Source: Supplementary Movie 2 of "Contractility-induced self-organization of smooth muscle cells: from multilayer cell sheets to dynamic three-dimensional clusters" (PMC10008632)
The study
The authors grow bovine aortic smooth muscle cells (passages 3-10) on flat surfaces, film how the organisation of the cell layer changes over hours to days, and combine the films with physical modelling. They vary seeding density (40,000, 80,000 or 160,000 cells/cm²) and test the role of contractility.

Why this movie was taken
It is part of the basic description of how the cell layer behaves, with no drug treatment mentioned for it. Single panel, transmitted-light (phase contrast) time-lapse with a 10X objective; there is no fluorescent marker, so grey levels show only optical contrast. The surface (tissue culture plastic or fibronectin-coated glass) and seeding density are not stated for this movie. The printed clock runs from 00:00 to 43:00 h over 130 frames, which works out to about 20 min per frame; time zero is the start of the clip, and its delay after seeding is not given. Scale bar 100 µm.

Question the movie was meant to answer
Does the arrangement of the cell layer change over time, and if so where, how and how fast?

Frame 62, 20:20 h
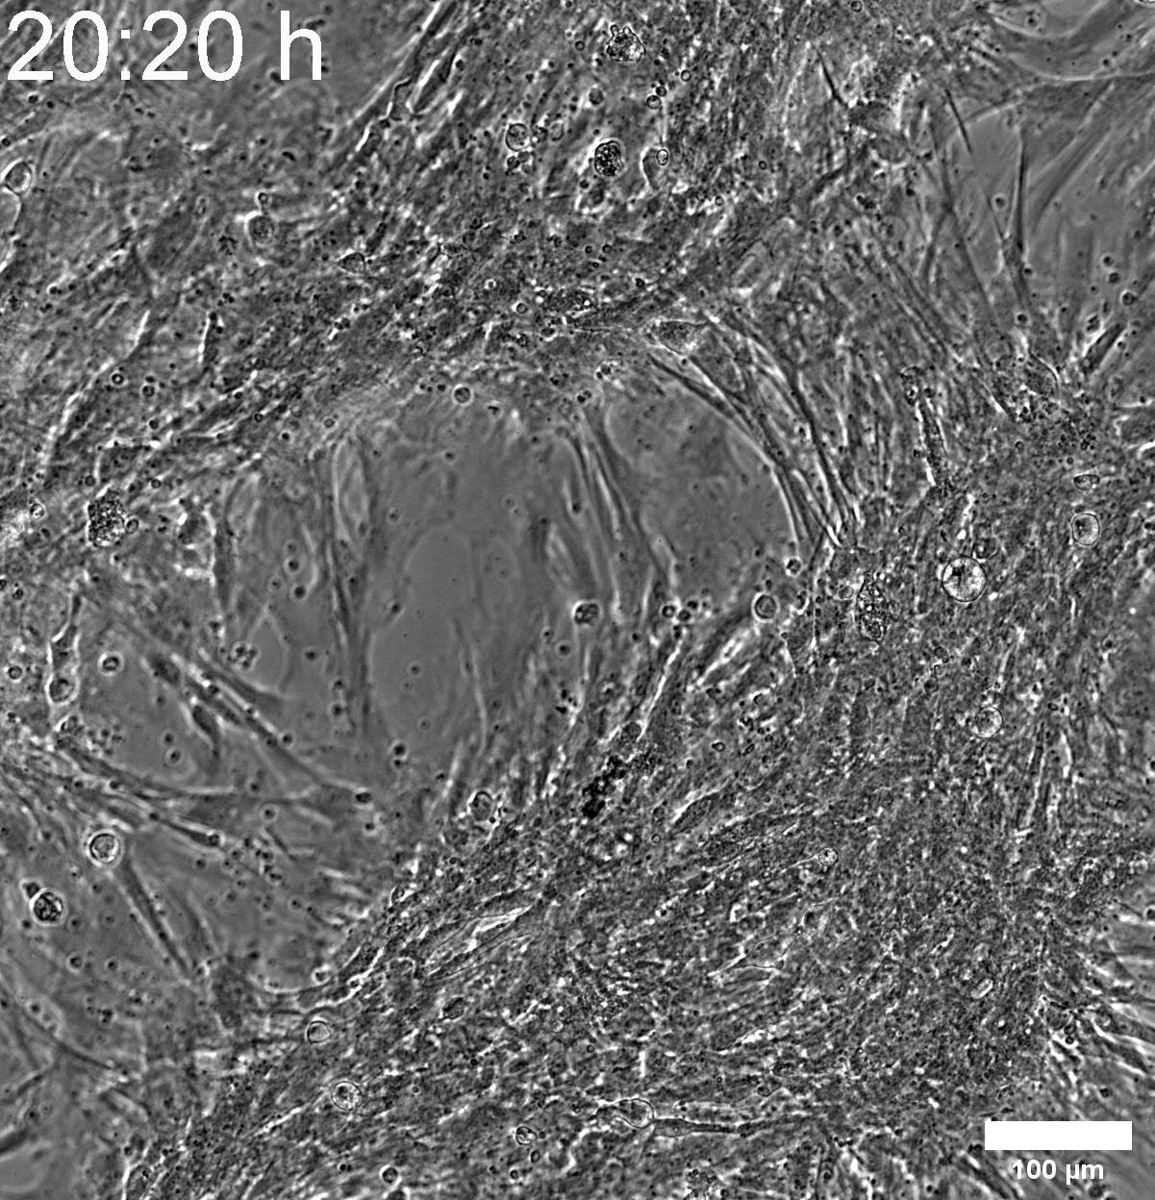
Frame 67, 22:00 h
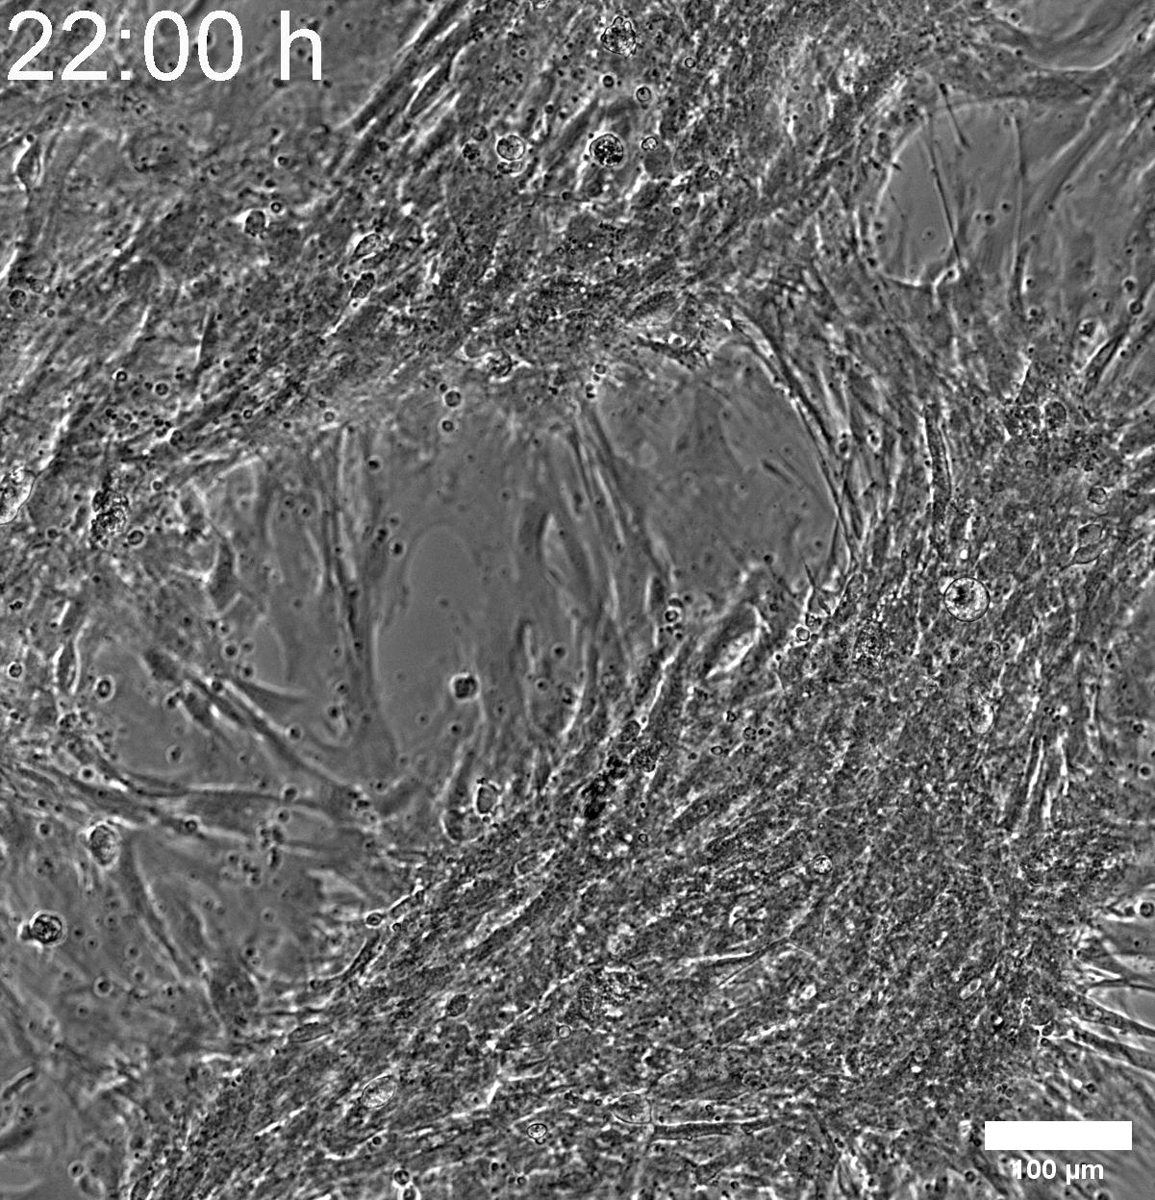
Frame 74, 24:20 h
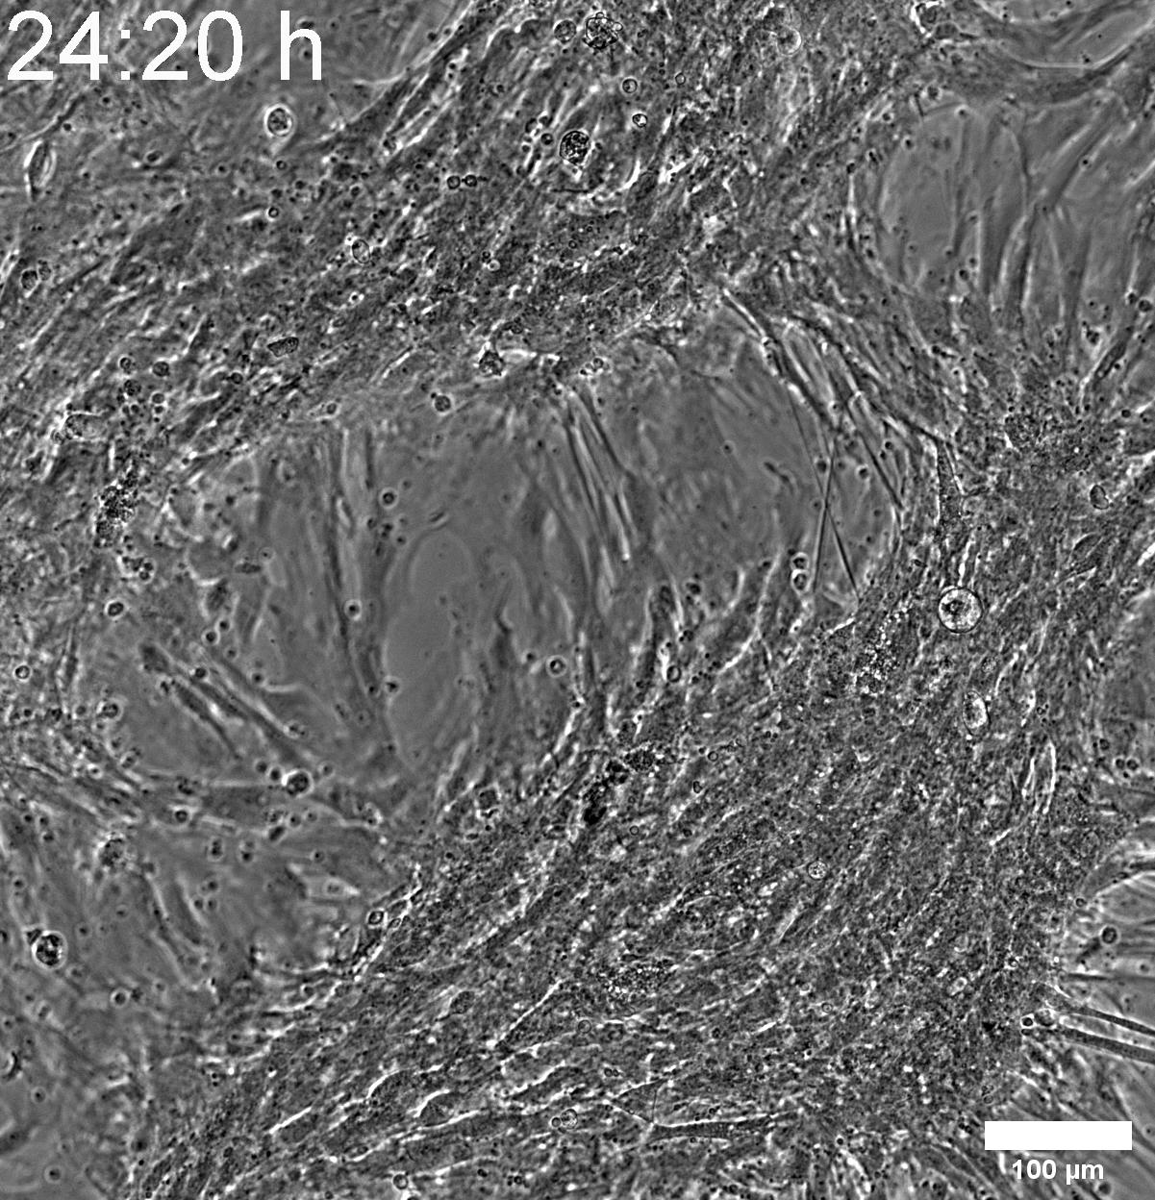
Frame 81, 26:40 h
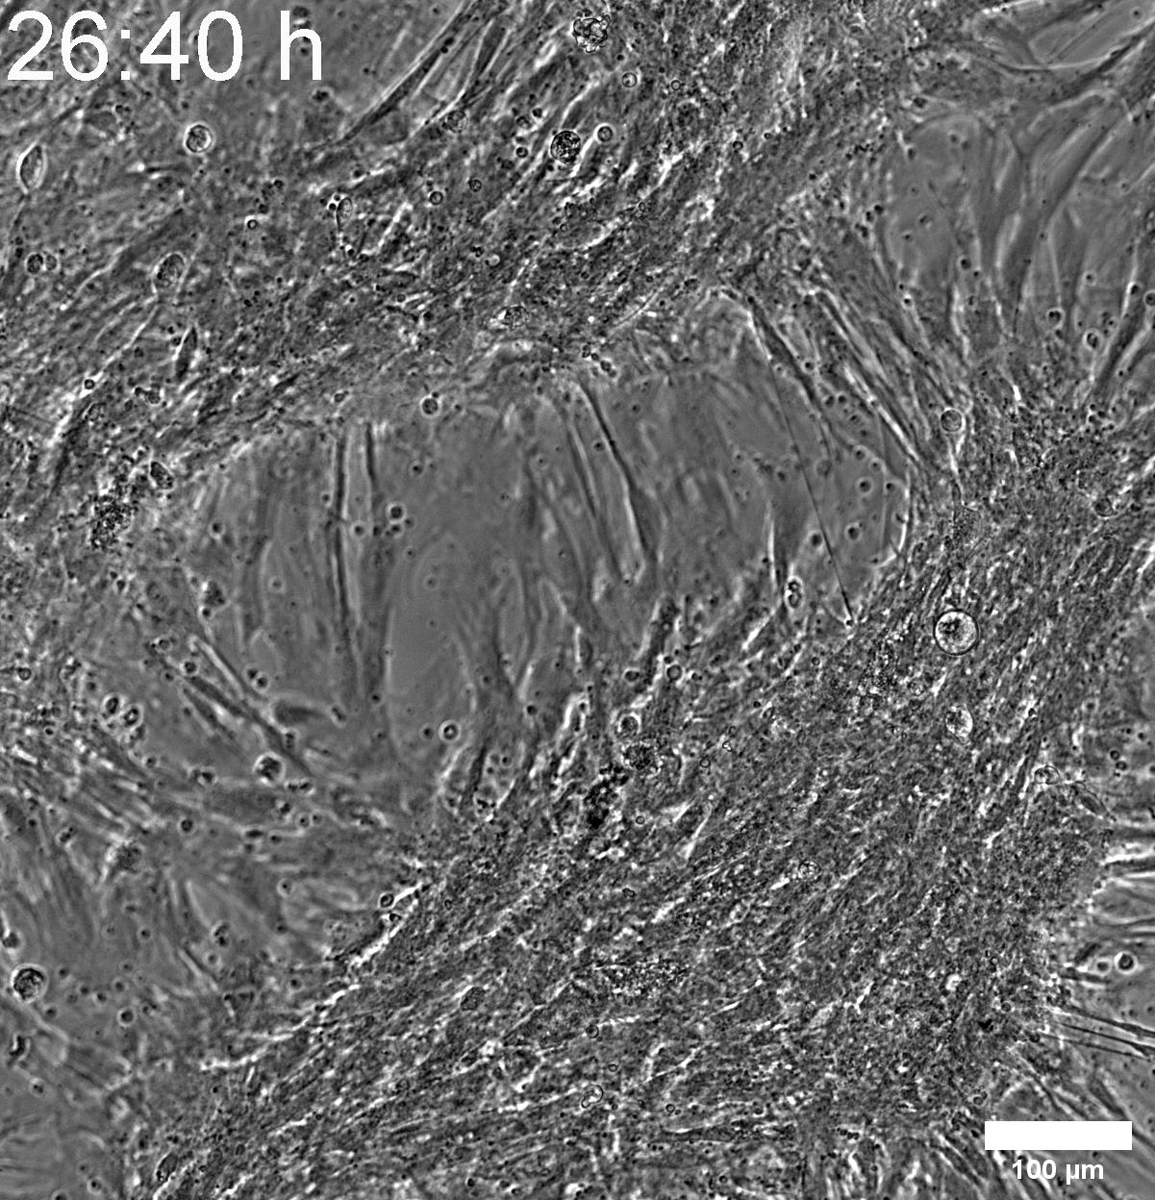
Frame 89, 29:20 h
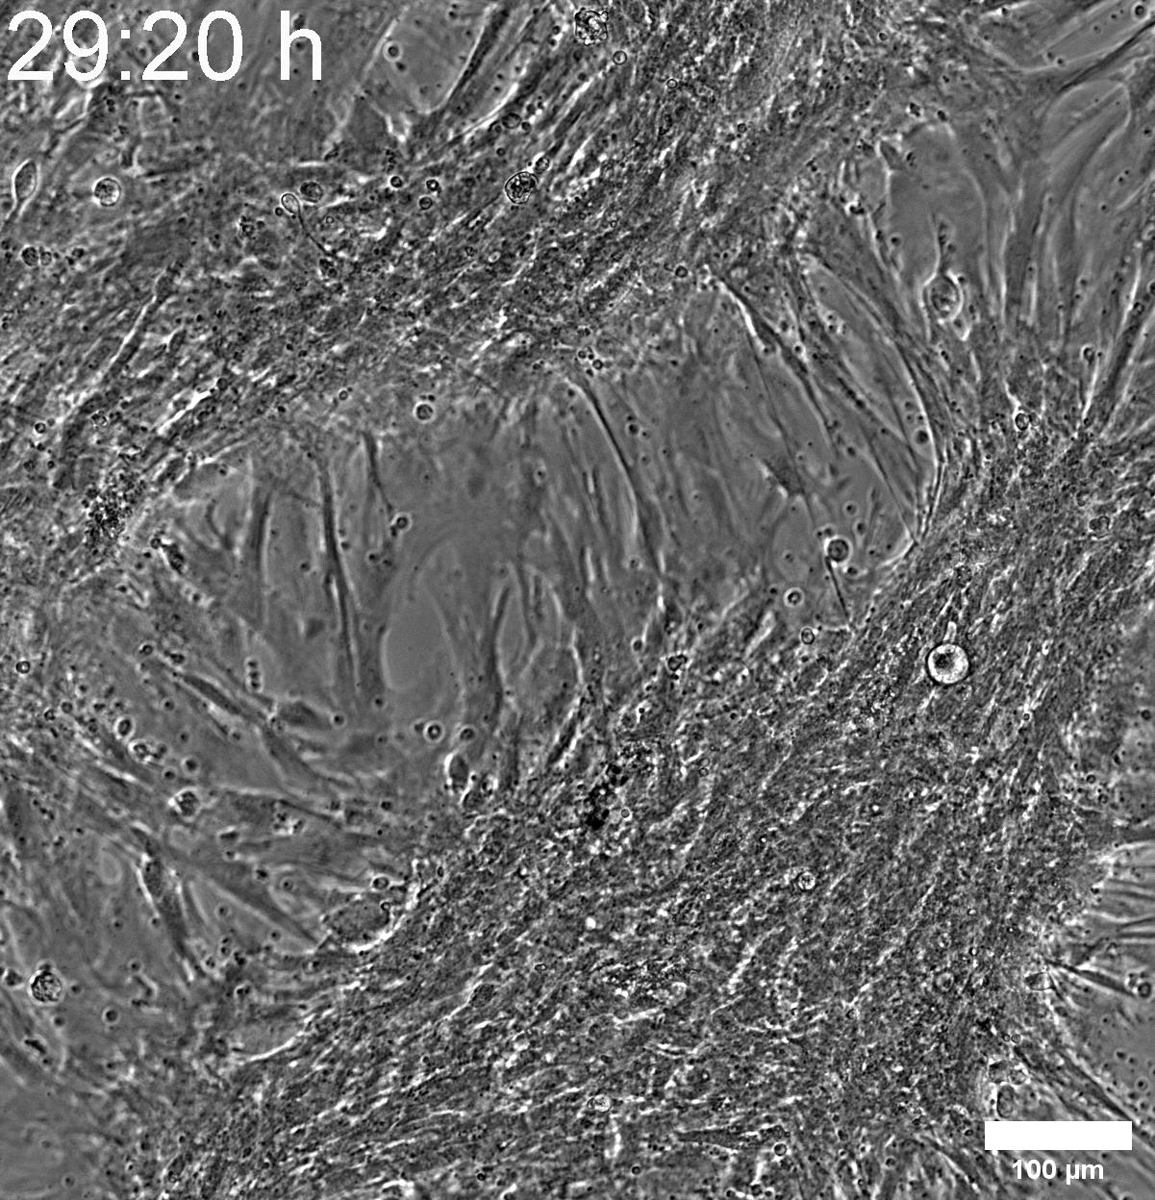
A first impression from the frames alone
Left-behind cells form a parallel array steeply crossing the axis of the thick sheet. Seen: from about 20:00 the spread cells become a comb of parallel spindles spanning the hole from rim to rim, while the dense sheet below aligns along the hole's long axis. The two directions cross at a steep angle. Established: spindle-shaped cells can form stacked layers with crossed orientations. Inference: the tear may expose a pre-existing crossed basal layer, or the floor cells may align with tension between the two rims. The first would be a natural weak plane for delamination.

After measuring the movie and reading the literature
Cells left in a tear keep their grain
In one filmed tear of a dense smooth muscle layer, the gap opened along the direction its cells already pointed, and the cells left in the middle of the gap kept that direction, so they cross the thick sheet on either side at about 55 degrees, an angle of which about 35 degrees was already there before the tear.

Two tests this finding needs could not be completed: layers cannot be separated in phase contrast, and the tear axis was compared with the earlier grain for only one hole. What follows is limited accordingly.

The crossing is real. Late in the movie the thin floor cells average 97 degrees (83 tiles), the sheet below 43 (110 tiles) and the sheet above 39 (54 tiles), a crossing of about 55 degrees, rising to about 73 at the right end. But the floor is not one parallel comb; it fans. Nor does the pattern start at frame 62: the centre of the hole is aligned by frame 9 and steady from frame 15 to 118.

Much of the crossing predates the tear. In frames 1-5 the patch that will open is already near-vertical, with a coherence matched by 3.5% of random windows, although a third of windows share roughly that direction. The same floor and sheet positions already differ by 33-35 degrees, side by side. The hole opens along this grain: material above and below parts by up to 56 and 44 pixels, against at most 13 sideways. The central floor cells then keep it.

Whether the sheet also turns is uncertain. Three of five tracked rim patches swing towards the edge within four frames, but two of them start almost without texture, and two fixed regions of the lower sheet end where they began. Over the whole late hole, floor tiles changed by 16-18 degrees, against 25 in the lower and 15-20 in the upper sheet, so the contrast is small. The right part of the floor did change, from a weak 80-98 to 120 degrees, as tension between the rims would predict.

Movies 8 and 1 also film tears. In 6 of 8 hand-placed patches the grain ends within 10 degrees of where it began; one patch in each movie does not. Tear axes were not measured there.

So the best reading is that left-behind cells in the middle of the gap keep an older local grain. That tension along the grain causes the tear is inference; older gaps on both sides of the hole could force the same direction. An exposed crossed basal layer is less likely, as the authors' three-layer sample twists by about 30 degrees, but is not excluded.

The paper shows this field in Fig. 2 and describes strained bridging cells. Asked whether the nematic axis influences holes, the authors said alignment could not be discerned, citing this movie. Crossed myoblast layers that keep their direction are the nearest opened work. Fig. 2a implies 5 minutes per frame where the movie prints 20.

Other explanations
1. Floor cells align later, or are held, by tension between the rims (about 20% as main cause; likely contributes at the right). For: floor fans across towards the rims; right region firms up from coherence 0.1 to 0.6 and to 112-120 deg. Against: the centre is aligned before the tear and at frame 9.
2. A pre-existing crossed basal layer is exposed (about 15%). For: layers differ in angle in the authors' three-layer sample, peaks by eye about 105, 115 and 137 deg (Fig. S10c); phase contrast merges layers, so the grain seen before the tear may be basal. Against: that twist is about 30 deg, and one coherent direction is seen at the site.
3. Geometry: older gaps lie on the left and right of the new hole, so the strip between them may be stretched vertically and can only recoil vertically. This would give the same grain and opening axis without grain causing the tear; not separable with one hole. It is compatible with the explanation above for the floor cells but competes with 'grain sets the tear'.
4. Chance or texture artefact (about 10%). Against: stable over 110 frames and smoothing of 1-5 px. For: a third of random windows share the direction.

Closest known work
Nearest opened: PMC10019763, Crisscross multilayering of cell sheets (passages). C2C12 bilayers become perpendicular because cells keep their orientation while layers slide at stationary +1/2 defects. Same: spindle cells keep direction and end crossed. Differs: stacking without a tear. Left as new: the crossing beside a spontaneous tear in smooth muscle.
PMC10008632 (source, opened): same field and strained bridging cells; no live orientation.
PMC13469578 (passages): simulated holes near antiparallel +1/2 defects, with alignment at the hole edge scored; epithelial-type monolayer, no left-behind layer.
PMC13274700 (abstract in search only, a check, not opened): detaching fibroblast sheets contract most along the nematic director; likely the closest in physics, patterned cells and whole-sheet release.

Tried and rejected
Onset at frame 62: rejected. One parallel comb: rejected. My own earlier claim that the crossing is made mainly by the sheet turning after the tear: withdrawn, because 33-35 deg of difference is present beforehand and the tracked patches are weak. Threshold masks before frame 20 are patchy, so a fixed window was used. First tracking run printed nothing and was redone; deep and far patches were too incoherent. A search on hill-and-valley cultures returned nothing relevant. Defects at the tear site were not mapped.

